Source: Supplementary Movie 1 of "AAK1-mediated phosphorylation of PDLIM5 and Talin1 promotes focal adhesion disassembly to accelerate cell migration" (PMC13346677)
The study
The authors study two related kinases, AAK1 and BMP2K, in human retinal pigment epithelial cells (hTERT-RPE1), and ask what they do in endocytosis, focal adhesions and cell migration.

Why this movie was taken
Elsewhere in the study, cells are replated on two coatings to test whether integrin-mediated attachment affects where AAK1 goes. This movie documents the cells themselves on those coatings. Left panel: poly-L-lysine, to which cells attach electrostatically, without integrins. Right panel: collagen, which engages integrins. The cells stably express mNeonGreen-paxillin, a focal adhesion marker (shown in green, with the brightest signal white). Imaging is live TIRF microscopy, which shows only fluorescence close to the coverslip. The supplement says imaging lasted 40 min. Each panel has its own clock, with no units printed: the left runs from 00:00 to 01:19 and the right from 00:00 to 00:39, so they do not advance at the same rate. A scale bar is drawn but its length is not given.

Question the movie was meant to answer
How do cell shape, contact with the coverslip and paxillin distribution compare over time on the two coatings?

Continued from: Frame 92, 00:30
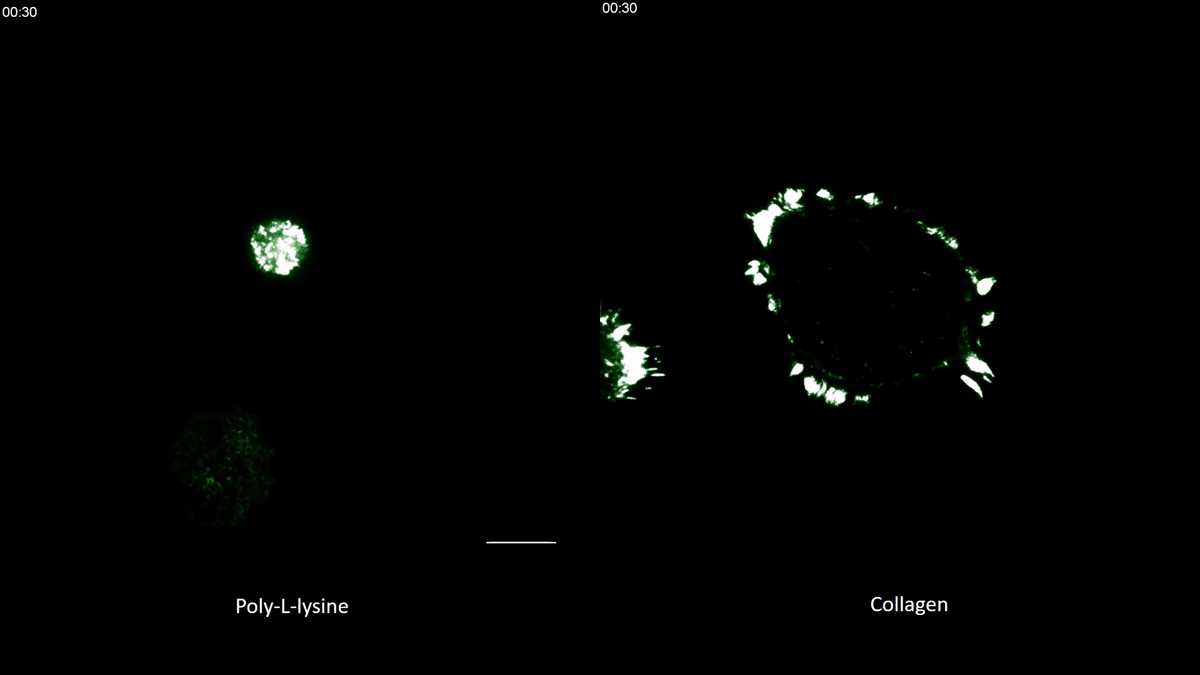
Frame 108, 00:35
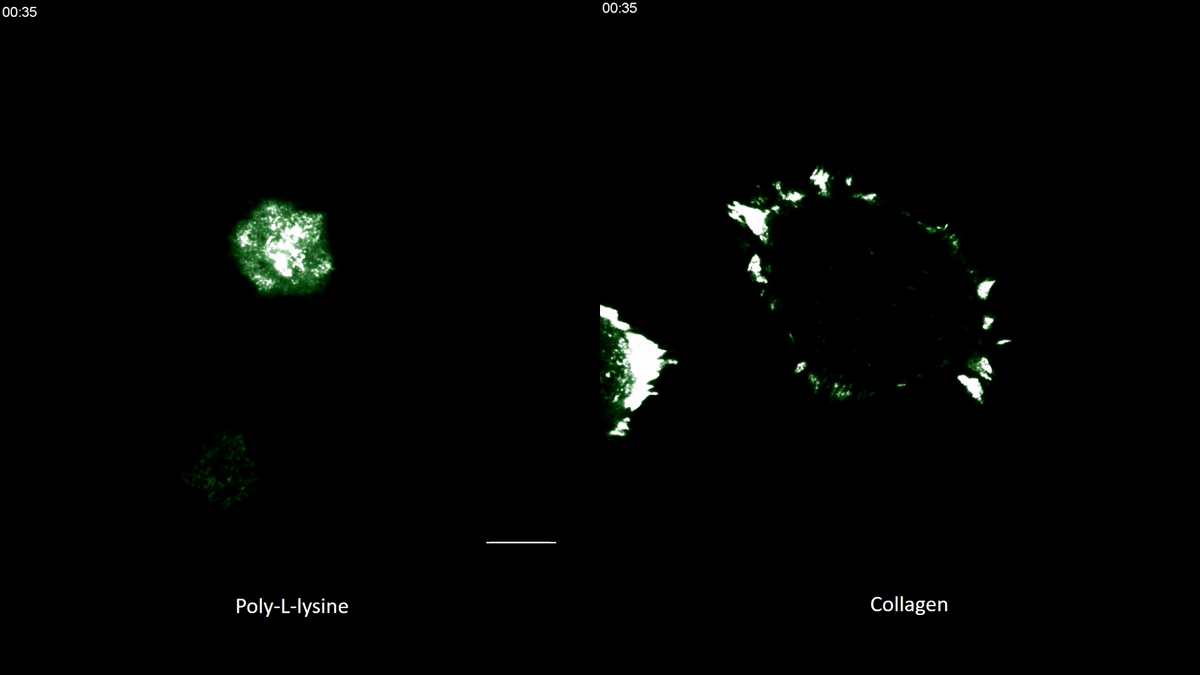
The collagen cells are redistributing adhesion toward protruding edges. In the main cell, one corner's wedge sends finger-like paxillin streaks outward and the neighbouring margin extends new ones, probably on Arp2/3-driven protrusions. Along the edge across the cell, a row of dense patches gradually faded, then broke into faint speckles without clear retraction, suggesting disassembly rather than pulling away. Large adhesions are therefore not always retained, contrary to my last note; loss of local tension or FAK/Src-driven turnover could explain this. The neighbour's fan of spikes filled into a continuous dense band, while separate streaks appeared beyond its flank and strengthened, again fitting contacts made ahead of the margin.

On poly-L-lysine, the bright cell reversed its contraction: a faint fringe grew slowly, then the contact expanded to about 2.6 times its area at 00:30 and became angular, with diffuse paxillin around persistent central patches. It has still not regained its size before the contraction. Cortical relaxation or early protrusion could cause this. The dimmer cell shrank, so its broadening was transient. Both contacts fluctuate without building elongated adhesions.

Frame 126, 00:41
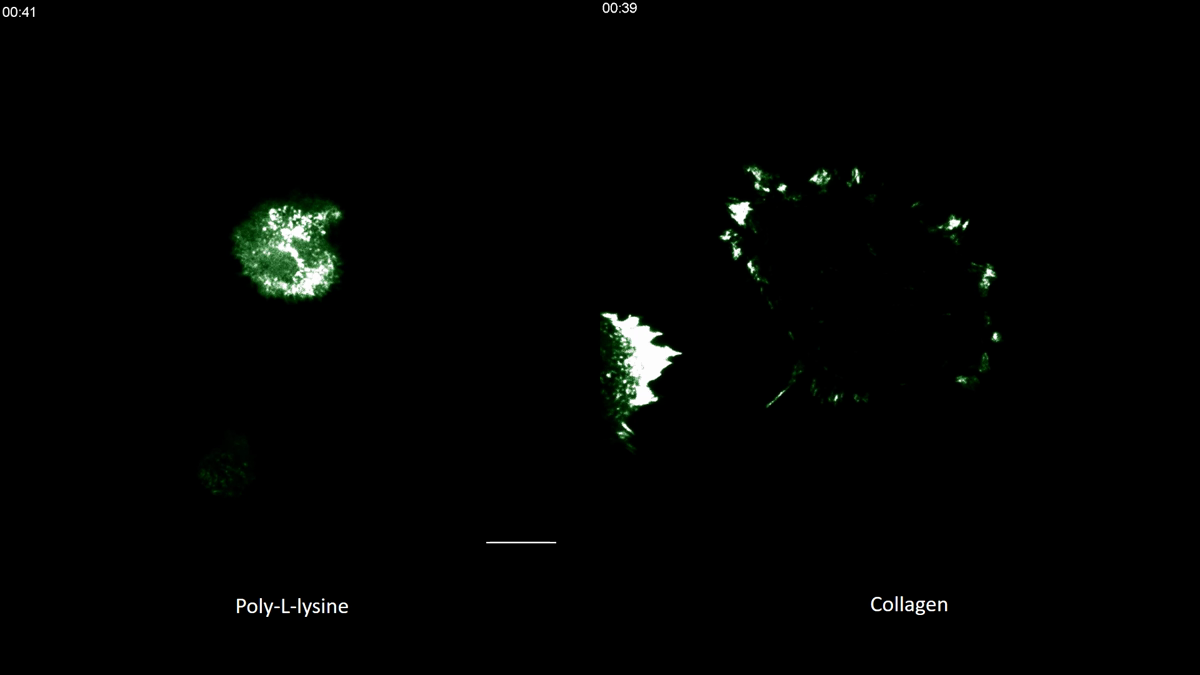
On collagen, the main cell is losing paxillin from nearly all its adhesions while still edging outward at some corners. Between 00:36 and 00:38 its displayed paxillin fell by about half, in old and recent patches alike, so this is a change across the whole cell and not only local turnover. Widespread disassembly, loss of tension or slight lifting from the coverslip could each cause it. One large corner wedge shrank as patches formed beside it farther out, and the wedge at the opposite corner largely faded. A third corner built a new patch, and a nearly cleared edge regained a row of small ones, so assembly continues at low level. A thin paxillin-bearing spike then extended outward from the adjoining corner; since that margin had not retracted, it looks more like a filopodium than a retraction fibre. The neighbour's dense band developed long teeth, probably adhesions aligned with actin bundles. Collagen's record stops at 00:39, so its later stillness is not biological.

On poly-L-lysine, the bright cell kept its enlarged contact but became asymmetric: paxillin shifted mostly toward one side, where a small arm extended and a notch deepened late. Local protrusion beside cortical contraction could explain this, but no elongated adhesions formed. The dimmer cell's contact continued shrinking.

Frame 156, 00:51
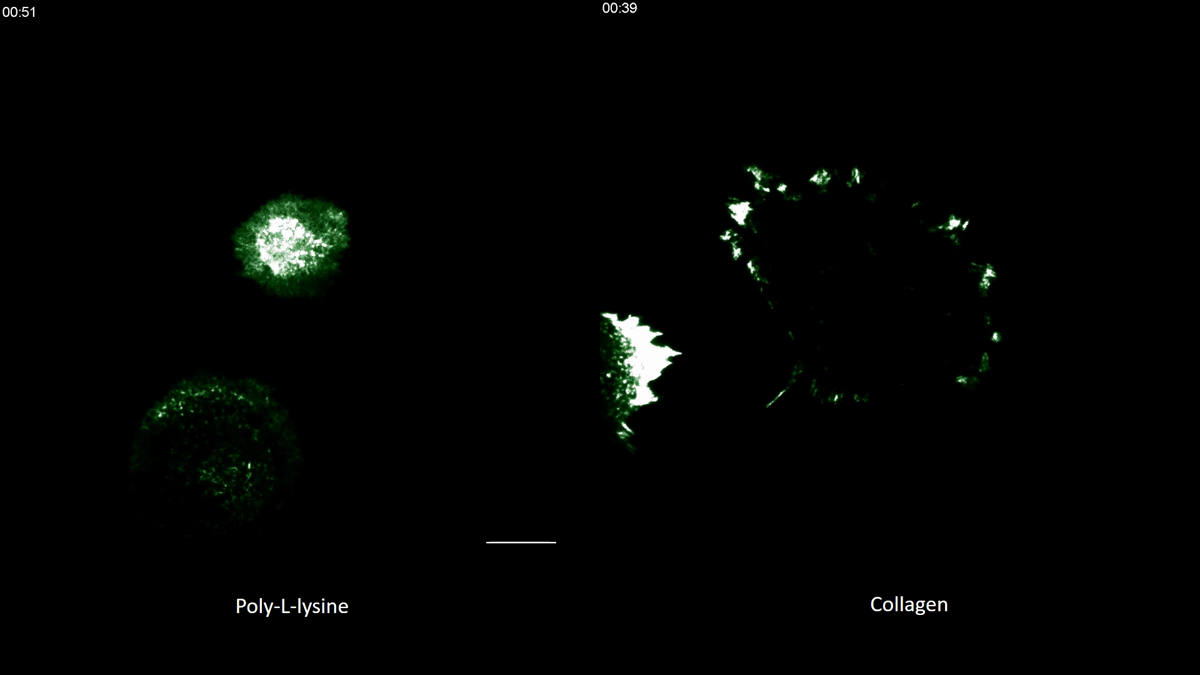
On poly-L-lysine, the dimmer cell is spreading again, to about twice the footprint it reached around 00:30, so small fluctuations no longer describe its behaviour on this coating. Around 00:44 it placed faint paxillin patches well outside its small speckled contact. These became an arc by 00:46, with a dim gap between them and the old contact, so the cell margin probably touched down first while membrane behind it stayed farther from the glass. Spreading then slowed as the arc joined up and the footprint rounded to nearly three times its former width. Paxillin puncta line up just inside a faint fringe, resembling nascent adhesions behind a lamellipodium. Integrins engaging secreted matrix could explain this, though settling blebs or electrostatic attachment could contribute; none has clearly elongated.

The bright cell filled its notch by about 00:46 and spread paxillin across the contact, then lost it from the periphery, leaving a dense centre while its outline largely held. Its peripheral complexes probably disassembled, or that membrane lifted slightly. Collagen's record remains stopped.

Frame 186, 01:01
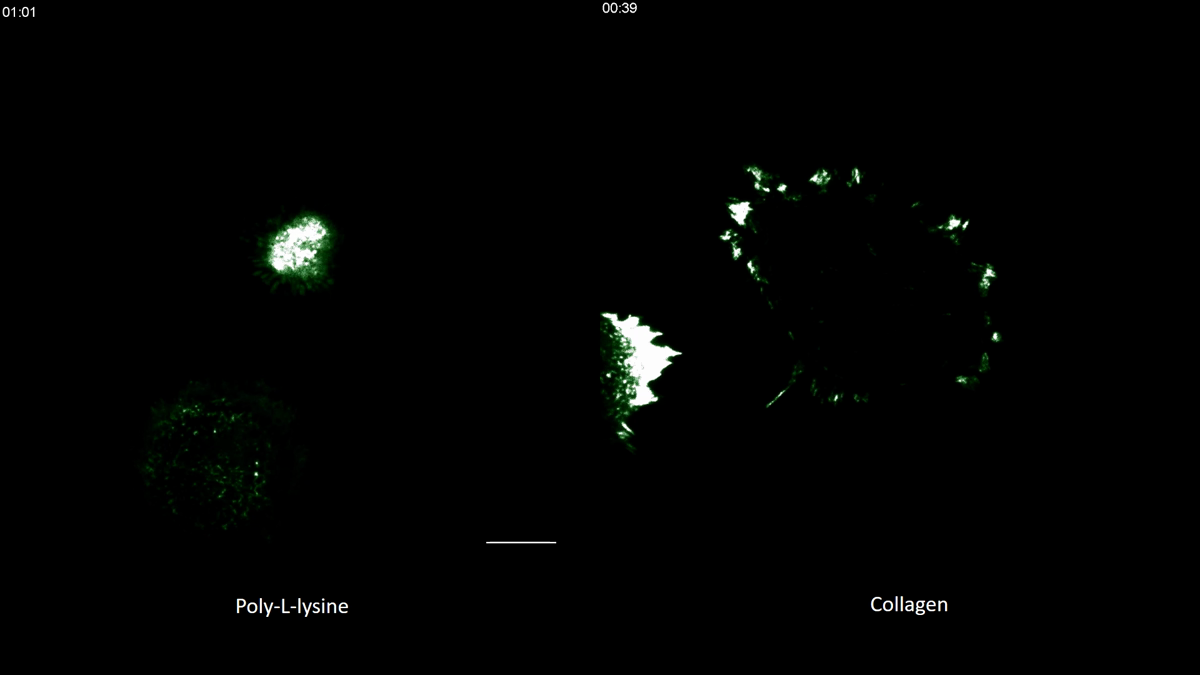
On poly-L-lysine, the bright cell contracted again, so its enlarged contact was not lasting spreading. It lost its fringe by 00:52, then pulled into a small, dense, round disc by 00:56. Faint paxillin spokes now radiated across roughly its former footprint, so they are probably retraction fibres still held by the coating while cortical actomyosin drew the body in; filopodia are an alternative. By 00:59 some spokes bore short radial marks, the nearest this cell has come to elongated adhesions, but they had largely faded by 01:01, as the disc widened into an oblong.

The dimmer cell stopped spreading but largely kept its broad footprint. Its arc gave way to puncta across the contact, including the former dim gap, so membrane there has probably settled closer and small complexes formed. A row near one margin held its place, suggesting some anchorage, without elongating. The puncta brightened sharply at 00:56–00:57, just after the whole field was displaced slightly, and dimmed by 01:01 along with the other cell's spokes; a focus adjustment could explain those swings. Collagen's record remains stopped.

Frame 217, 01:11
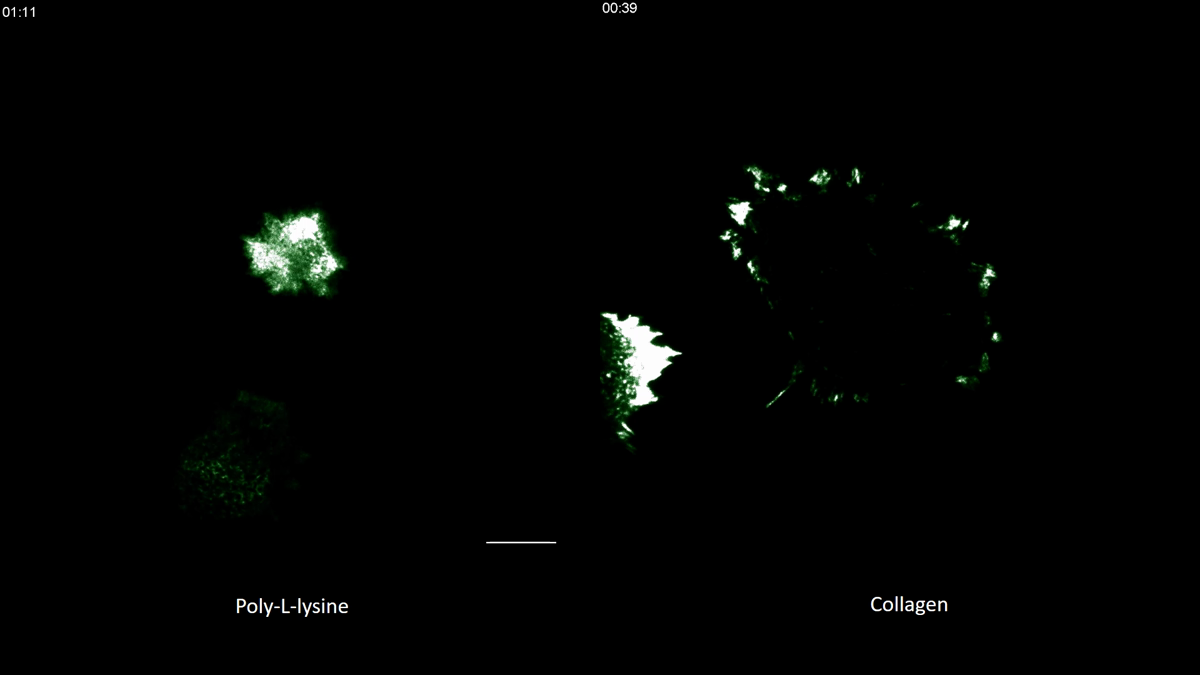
On poly-L-lysine, the bright cell is re-extending, but unevenly. From about 01:04 it broke into separate lobes, reaching roughly the footprint its paxillin spokes had marked, so those fibres may have guided membrane back. Paxillin packed into one marginal lobe while thinning between lobes; by 01:11 that lobe had rejoined a spiky, star-shaped contact and a patch opposite had strengthened. Local actin protrusion is probable, though blebs settling onto the coating could contribute. The patches shift within minutes without becoming elongated adhesions.

The dimmer cell lost its broad footprint, shrinking to about half its width by 01:06, so its spreading was also reversible. It withdrew mainly from other sides while the margin near the earlier row of puncta stayed almost in place, supporting some anchorage there. By 01:09 a faint patch reappeared outside the contact, then joined it as puncta increased, suggesting membrane touching down again. The bright cell's signal stayed strong throughout, making focus loss alone unlikely. Collagen's record remains stopped.

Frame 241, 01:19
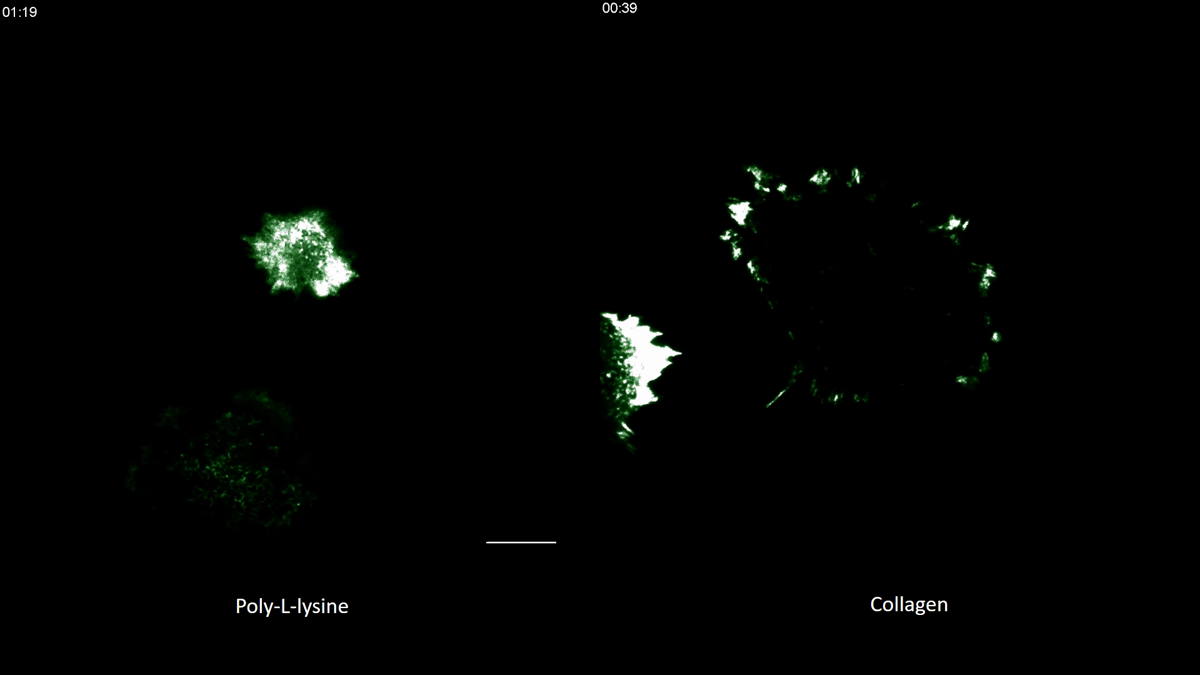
On poly-L-lysine, the bright cell is shifting its adhesive contact from one side to the other without a net gain in footprint. Paxillin built up in one marginal lobe as the opposite lobe faded and, by 01:15, pulled in. The dense lobe was then smoothly rounded, like a bleb pressed onto the coating, but gained a pointed tip by 01:16, perhaps as actin refilled it. The retracted side re-extended as short spikes by 01:19. Competing cortical contraction and local protrusion could explain this; no elongated adhesions formed.

The dimmer cell is spreading a third time. From about 01:12 it placed faint paxillin patches beyond its contact; these became a broken outer arc separated by a dim gap, while puncta dispersed across a wider footprint. This repeats its pattern at 00:44–00:46, with the margin touching down first. Over the whole record, poly-L-lysine supports attachment and reversible spreading with small puncta, whereas collagen supported sustained spreading with large peripheral adhesions, although the main cell's adhesions had faded markedly by the end of its record. Collagen's record remains stopped.

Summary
Collagen-bound integrins probably trigger actin protrusion and recruit paxillin into adhesions, which actomyosin tension then matures. The main collagen cell started compact at 00:00 and spread rapidly, clearing interior paxillin into a marginal ring by 00:06. Spreading paused around 00:09–00:13, then resumed in local bursts at different corners. Outer adhesions replaced inner ones, and long streaks had formed by 00:27. From 00:30 to 00:39 many large adhesions broke up without clear retraction, and between 00:36 and 00:38 paxillin fell by about half across the whole cell. Smaller patches still formed, and a neighbouring cell built a dense, toothed front.

Poly-L-lysine holds the membrane electrostatically. The bright cell there slowly enlarged its contact about 2.5-fold between 00:04 and 00:18, while paxillin dispersed into puncta and then a transient ring (about 00:16–00:23). It contracted to a disc by 00:30, expanded by 00:35, contracted again by 00:56, and re-extended unevenly from 01:04. A dimmer cell touched down around 00:04, then spread three times: about 00:24–00:30, more broadly at 00:44–00:51, and again by 01:19, withdrawing in between. Shifting cortical contraction and protrusion, with weak anchorage, probably explains this reversibility. Neither cell built clear elongated adhesions.

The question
The movie answers this partly. The contrast is clear: by 00:06 the collagen cell is broad and angular with peripheral paxillin and covers about four times the area of the poly-L-lysine cell, whose paxillin is central. At 00:27, large adhesions and streaks contrast with puncta. The supplement describes spreading and focal adhesions on poly-L-lysine as absent; the frames fit that for large adhesions, but show limited, reversible spreading, and the dimmer cell can become broad.

Only two cells are seen per coating, one cut off by the field edge, and their brightness differs. The panel clocks agree until collagen stops at 00:39. Its 40 time points fit the stated 40 min if the clock reads hours and minutes, which would make the poly-L-lysine record about twice as long, but no units are printed. The field jumps slightly a few times, and some brightness changes on poly-L-lysine (00:24, 00:56) coincide with such jumps or affect both cells, so they may be focal. Integrin dependence is not tested, nor is AAK1 shown.

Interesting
1. On collagen, paxillin marks repeatedly appeared ahead of the margin, which later reached many of them (00:00–00:06, 00:27–00:35). Filopodial contacts may guide spreading; in fibroblasts, filopodial β3-integrin adhesions elongate when the lamellipodium overruns them (PMC4167701). I am fairly sure of the sequence, less of the cause. Image membrane, actin and paxillin together, and inhibit formins or Arp2/3.

2. The dimmer poly-L-lysine cell twice placed an outer paxillin arc beyond a dim gap (about 00:44–00:46 and 01:12–01:19). Its margin may touch down first, perhaps through secreted matrix. I am moderately sure of the pattern and unsure of the mechanism. Block integrins, remove secreted fibronectin, and measure membrane height by interference reflection.

3. The main collagen cell lost large adhesions without retracting (00:30–00:39). Gradual bleaching alone is unlikely, because the last loss was abrupt and new patches appeared meanwhile; the neighbour is a weak control, since it arrived later and its signal is saturated. Integrin endocytosis, lost tension or slight lifting could be responsible. In the study's Supplementary Movie 3, AAK1 builds up at an adhesion on collagen as its paxillin fades, which makes endocytosis worth testing. I am fairly sure of the loss; the mechanism is speculative. Image clathrin and AAK1 with paxillin, and inhibit dynamin, AAK1/BMP2K or myosin II.

